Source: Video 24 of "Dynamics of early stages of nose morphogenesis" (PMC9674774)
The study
The author films living chicken embryos by time-lapse video microscopy, and uses particle imaging velocimetry to measure tissue movements and strain while the face, eyes and nose form.

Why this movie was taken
It belongs to a group of close-up films of the oculo-nasal area, taken before the nasal pit appears (or, if it is a neighbouring video, of the eye area before the lens forms), to look at short-term tissue behaviour. Single panel, white light, greyscale, no staining or fluorescence; no treatment is mentioned. Scale bar 100 µm. A black circle is drawn in the first frame and is absent from the last; its meaning is not stated. No clock is printed, and the frame interval, duration and stage are not given for this file.

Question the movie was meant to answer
Does the tissue in this area move over short times, and if so where, in what direction and with what time course?

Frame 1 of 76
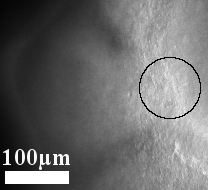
This is the surface of a living chick embryo's head, where ectoderm, a thin epithelial sheet, covers the growing brain and eye rudiment with variable amounts of mesenchyme in between. The large, rounded bulge that falls out of focus is probably the optic vesicle: two dark creases pinch its base, as they flank the eye stalk in a labelled film of the same study. The in-focus ectoderm would then lie over the root of the stalk, on the brain side, and its fine grain probably comes from cell outlines and surface relief scattering white light.

In chick embryos, placodal ectoderm thickens and then bends inward to form the lens and the nasal pit, with RhoA, F-actin rearrangement and apical constriction (PMC4736041). Its cells are joined by adherens junctions, so tension, or movement of the tissue beneath, can displace many cells together. The film asks whether such collective movement occurs here over short times, with the surface grain serving as natural tracers.

At the start, the ectoderm is continuous, and no pit is evident in the circled patch, about 95 µm across. A neighbouring film of the study has a similar circle around the point on which its displacement map converges, so this one probably marks a site where contraction is of interest. One frame cannot show whether the tissue is moving or under tension.

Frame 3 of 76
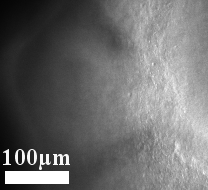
The ectoderm beside the bulge is at rest in its plane over this very short interval. Grain on both sides of the circled patch, the forked bright fold and the surface beyond the oblique ridge all keep their positions to within about 0.2 µm, so there is no sheet-wide flow and no drift toward or away from the bulge. Any tension carried by the cell junctions is therefore balanced for now.

The ridge crossing the patch stands out slightly more sharply, and the ectoderm on its far side is darker and smoother. Such shading could arise if the sheet tilts or buckles slightly along the ridge, driven by actomyosin tension or by displacement of the tissue beneath. A small focus or lighting change could do the same, so bending is only a guess. No pit or new fold has formed.

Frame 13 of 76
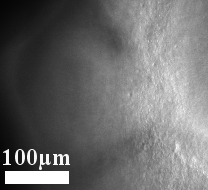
The ectoderm beside the bulge still shows no sheet-wide sliding, but its relief along the oblique ridge has softened. The crest was narrow and well defined at the start of this interval. It loses its edge early and stays diffuse, while grain and brightness now extend a little onto its far slope. The sharper ridge noted earlier was therefore short-lived and is not evidence of progressive folding.

Tracer-like specks near the bulge and the bright surface fold farther along the sheet stay within about 1–2 µm of their earlier positions, so the epithelium keeps its in-plane arrangement, with no sign of cells converging on a pit. The change could mean that the ridge is flattening or that this stretch is moving slightly along the viewing axis, perhaps as tension relaxes or the tissue beneath shifts. Because the ridge may lie at a different height from its neighbours, slight focus drift could also soften it selectively, so a mechanical cause remains a guess.

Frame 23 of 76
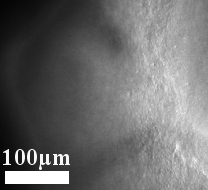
The ectoderm holds its in-plane arrangement through this interval: the dark speck nearest the bulge, the small dark dimple in the grainy sheet and the apex of the bright fold all stay within about 1 µm. If tension is acting here, it is balanced or too weak to slide the sheet measurably, and no cells converge toward a pit.

The clearest local change is at that fold, where a second, fainter limb becomes easier to see early in the interval and then persists, giving it a forked outline. A trace of this limb was already present, so a shallow existing crease has probably become more visible rather than a new fold having formed. A slight change in surface tilt or height, from ectodermal tension or from the tissue beneath, could expose it. Some fine grain nearer the dark crease beside the bulge is softer by the end, so a small focus change across the uneven surface could explain both effects. The oblique ridge does not regain its sharp crest.

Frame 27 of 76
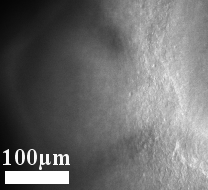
The ectoderm now contracts toward the circled patch, quickly and as a coherent sheet. From frame 24, cells on the two sides of the patch move in opposite directions, toward each other: the side bearing the forked fold by nearly 2 µm, the side next to the other dark crease by a little over 1 µm. By frame 27 two bands about 100 µm apart have come roughly 3 µm closer, a shortening of about 3%. The ectoderm nearest the bulge joins in, the dark speck there moving about 1.5 µm away from the bulge, and the tip of the fold moves with its neighbours, so its crease is not growing.

Most of the shortening lies across the patch itself, while the tissue beyond is carried along. Opposite motions and a local gradient rule out simple drift of the embryo, and a focus change does not explain them.

The oblique ridge sharpens as the sheet shortens, which could mean that it buckles slightly, though some change of focus occurs too. A burst of actomyosin contraction in the ectoderm, or in eye-stalk or brain tissue that drags it, would explain the speed. Other work on chick heads describes spontaneous contractions after dissection and contractions evoked by weak electric stimulation (PMC10973335); nothing here shows the trigger. No pit forms.

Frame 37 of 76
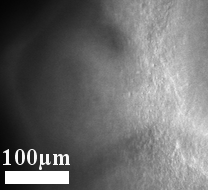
The contraction reaches its peak and then begins to relax. Ectoderm on the two sides of the circled patch keeps closing until about frames 30–31, when bands about 100 µm apart stand roughly 4 µm closer than before the event, a shortening of about 4%. They then move apart again, and by frame 37 about a third of the shortening is undone. The apex of the forked fold follows this course, advancing almost 1 µm more toward the patch and then giving back about 0.7 µm. The bright grain on the other side of the patch retreats by about 1.5 µm after the peak.

The sheet shortens in a few frames but lengthens more slowly, as expected if a brief pulse of active tension ends and stretched neighbouring tissue pulls the cells back against viscous resistance. That cause is inferred, since neither myosin nor calcium is labelled. Loss of fluid pressure in the vesicle followed by refilling is another possible cause.

The oblique ridge, now thin and straight, comes back about 1 µm toward the bulge as the tissue relaxes. The fine grain around the forked fold softens, so some change in height or focus accompanies the event. The contraction leaves no pit.

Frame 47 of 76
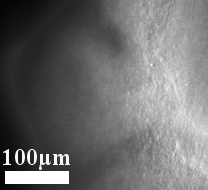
The ectoderm keeps relaxing after its contraction. The two sides of the circled patch go on separating, and by frame 47 only about 1.5 µm of the roughly 4 µm of closure remains. The apex of the forked fold slides back by about 0.5 µm, away from the patch. The movement is now slower than just after the peak, as in a passive viscoelastic return with a falling restoring force; lingering myosin activity could also slow it.

A point on the bulge side of the ridge becomes bright by mid-interval and lies about 1 µm closer to the bulge than the earlier grain. The surrounding ectoderm retreats the same way by roughly half that distance, so part of the shift is the relaxation itself. Its dark flank has changed sides, so a change in focus probably adds the rest. At about 3 µm across, it is probably too small to be a rounded mitotic cell; a cell fragment or surface speck is a better guess.

The oblique ridge loses some of its crest by frame 44 and partly regains it by the end. The fold keeps its forked outline, and no cells gather into a pit.

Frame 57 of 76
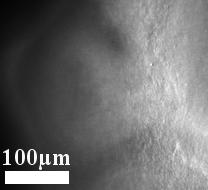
The ectoderm continues its slow return. The two sides of the circled patch move another 1 µm apart, leaving only about 0.4 µm of closure by frame 57. The forked fold's apex and the bright point across the patch each retreat by less than 1 µm, in opposite directions. These small steps are coherent over the whole sheet, so they are the tail of the relaxation and not random jitter or a new flow.

Recovery this close to the starting arrangement means the contraction was mostly elastic: few cells can have exchanged neighbours or stayed narrowed. In pulsed apical constriction in Drosophila, a contracted state that is not stabilised relaxes and its force is lost (PMC7403717). By analogy, this tissue may have contracted without a ratchet to hold the new shape, though cell outlines are not resolved here.

The fold's fainter limb, dim at the start, is visible again early and persists, which suggests an existing shallow crease. Between the dark crease beside the fold and the ridge, a tiny point brightens late and then dims without travelling; changing reflection from a cell surface or speck is more likely than a cell division.

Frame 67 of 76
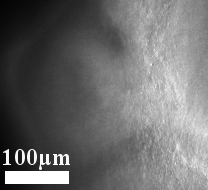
The ectoderm completes its relaxation. The two sides of the circled patch separate by a last 0.4 µm or so and by frame 67 are about as far apart as before the contraction; the forked fold's apex slides back by almost 1 µm to its original place. The tissue therefore regains its length with no measurable shortening left along this axis, and no cells gather toward a pit. The small point between the dark crease and the ridge stays at the same site, now less bright, which still fits a fixed reflecting speck or cell surface.

The surface relief holds through most of the interval, then shifts near the end. The fold's fainter limb dims and its apex blurs, while several fine grains in the ectoderm near the dark crease become crisper. The opposite changes could mean that the living sheet tilts slightly as the tissue beneath shifts, but a small focus change across uneven ectoderm would look the same and is the simpler explanation.

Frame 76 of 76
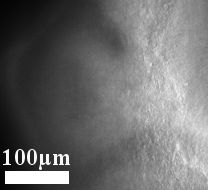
The ectoderm is at rest again: over this interval the two sides of the circled patch keep their separation to within about 0.3 µm, and no cells gather toward a pit. The fold's fainter limb shows again, confirming that its last dimming was not a loss. By the end, fine grain near the dark crease has softened and the small bright points have dimmed. Slight focus change across uneven tissue remains the simplest reading of these changes, though small rises and falls of the living sheet are possible.

Over the whole film, the ectoderm makes one local contraction. It starts abruptly at frame 24, shortens the tissue across the patch by about 4% by frames 30–31, and relaxes over the following 35 frames or so. The sheet ends within about 1 µm of its starting arrangement, with no lasting fold growth or invagination. The tissue can thus generate or receive a centripetal pull before any pit exists, but this single pull was not retained as bending. Without a frame interval, its speed cannot be given.

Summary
The ectoderm of the chick head is a continuous epithelium in which cell junctions and cortical actomyosin can share tension across many cells, while the brain, eye rudiment and mesenchyme push or pull from beneath. In chick embryos this sheet later thickens and invaginates, by apical constriction, to form lens and nose (PMC4736041). Here, at the base of what is probably the optic vesicle, it contracted once and relaxed. No printed clock or frame interval exists, so times are frame numbers.

From frame 1 to 23 the sheet was at rest, its grain moving by only a few tenths of a micrometre. From frame 24, ectoderm on both sides of the circled patch moved toward it. By frames 30–31, bands about 100 µm apart were roughly 4 µm closer, a shortening of about 4%. They then separated, ever more slowly, and regained their original distance by about frame 66. No pit appeared. The oblique ridge sharpened during the contraction, but its later swings, and those of the forked fold's fainter limb, may be partly focus changes.

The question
The movie answers much of it: yes, the tissue moves over short times. The movement is centripetal, toward the ridge side of the circled patch. It is strongest along the line joining the two dark creases, and weaker at right angles to it. The fold side moved by about 2–3 µm and the opposite side by a little under 2 µm. The time course is asymmetric: most of the shortening took about five frames (24–28), while relaxation was close to exponential, with a time constant of about 17 frames. The steepest gradient lies across the patch, so neither drift nor uniform magnification explains it. The trigger, true speed, vertical movement and motion of the out-of-focus bulge remain unresolved.

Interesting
First, the contraction starts abruptly and almost together across the field. It could be a spontaneous actomyosin burst, perhaps set off by calcium, or a response to handling or stimulation. Chick heads can contract spontaneously after dissection, and weak electric stimulation evokes a short twitch (PMC10973335), but no treatment is mentioned for this film. Confidence that a contraction occurred is high; confidence in its cause is low. Calcium and myosin imaging with a logged stimulus would test it.

Second, the shortening is almost fully undone, so the tissue behaved elastically. I am fairly sure of this along the main axis. Pit formation may need repeated or stabilised contractions; long films that count such events up to pit formation, with and without myosin inhibition, would tell.

Third, the pulling layer is unknown. The ectoderm may contract, or the eye stalk or brain vesicle beneath may shrink and drag it. Confocal stacks with separately labelled layers, or local laser cuts in the ectoderm, would separate these, and mapping Pax6 and Six1 in the same embryo would show whether the patch belongs to a placode.

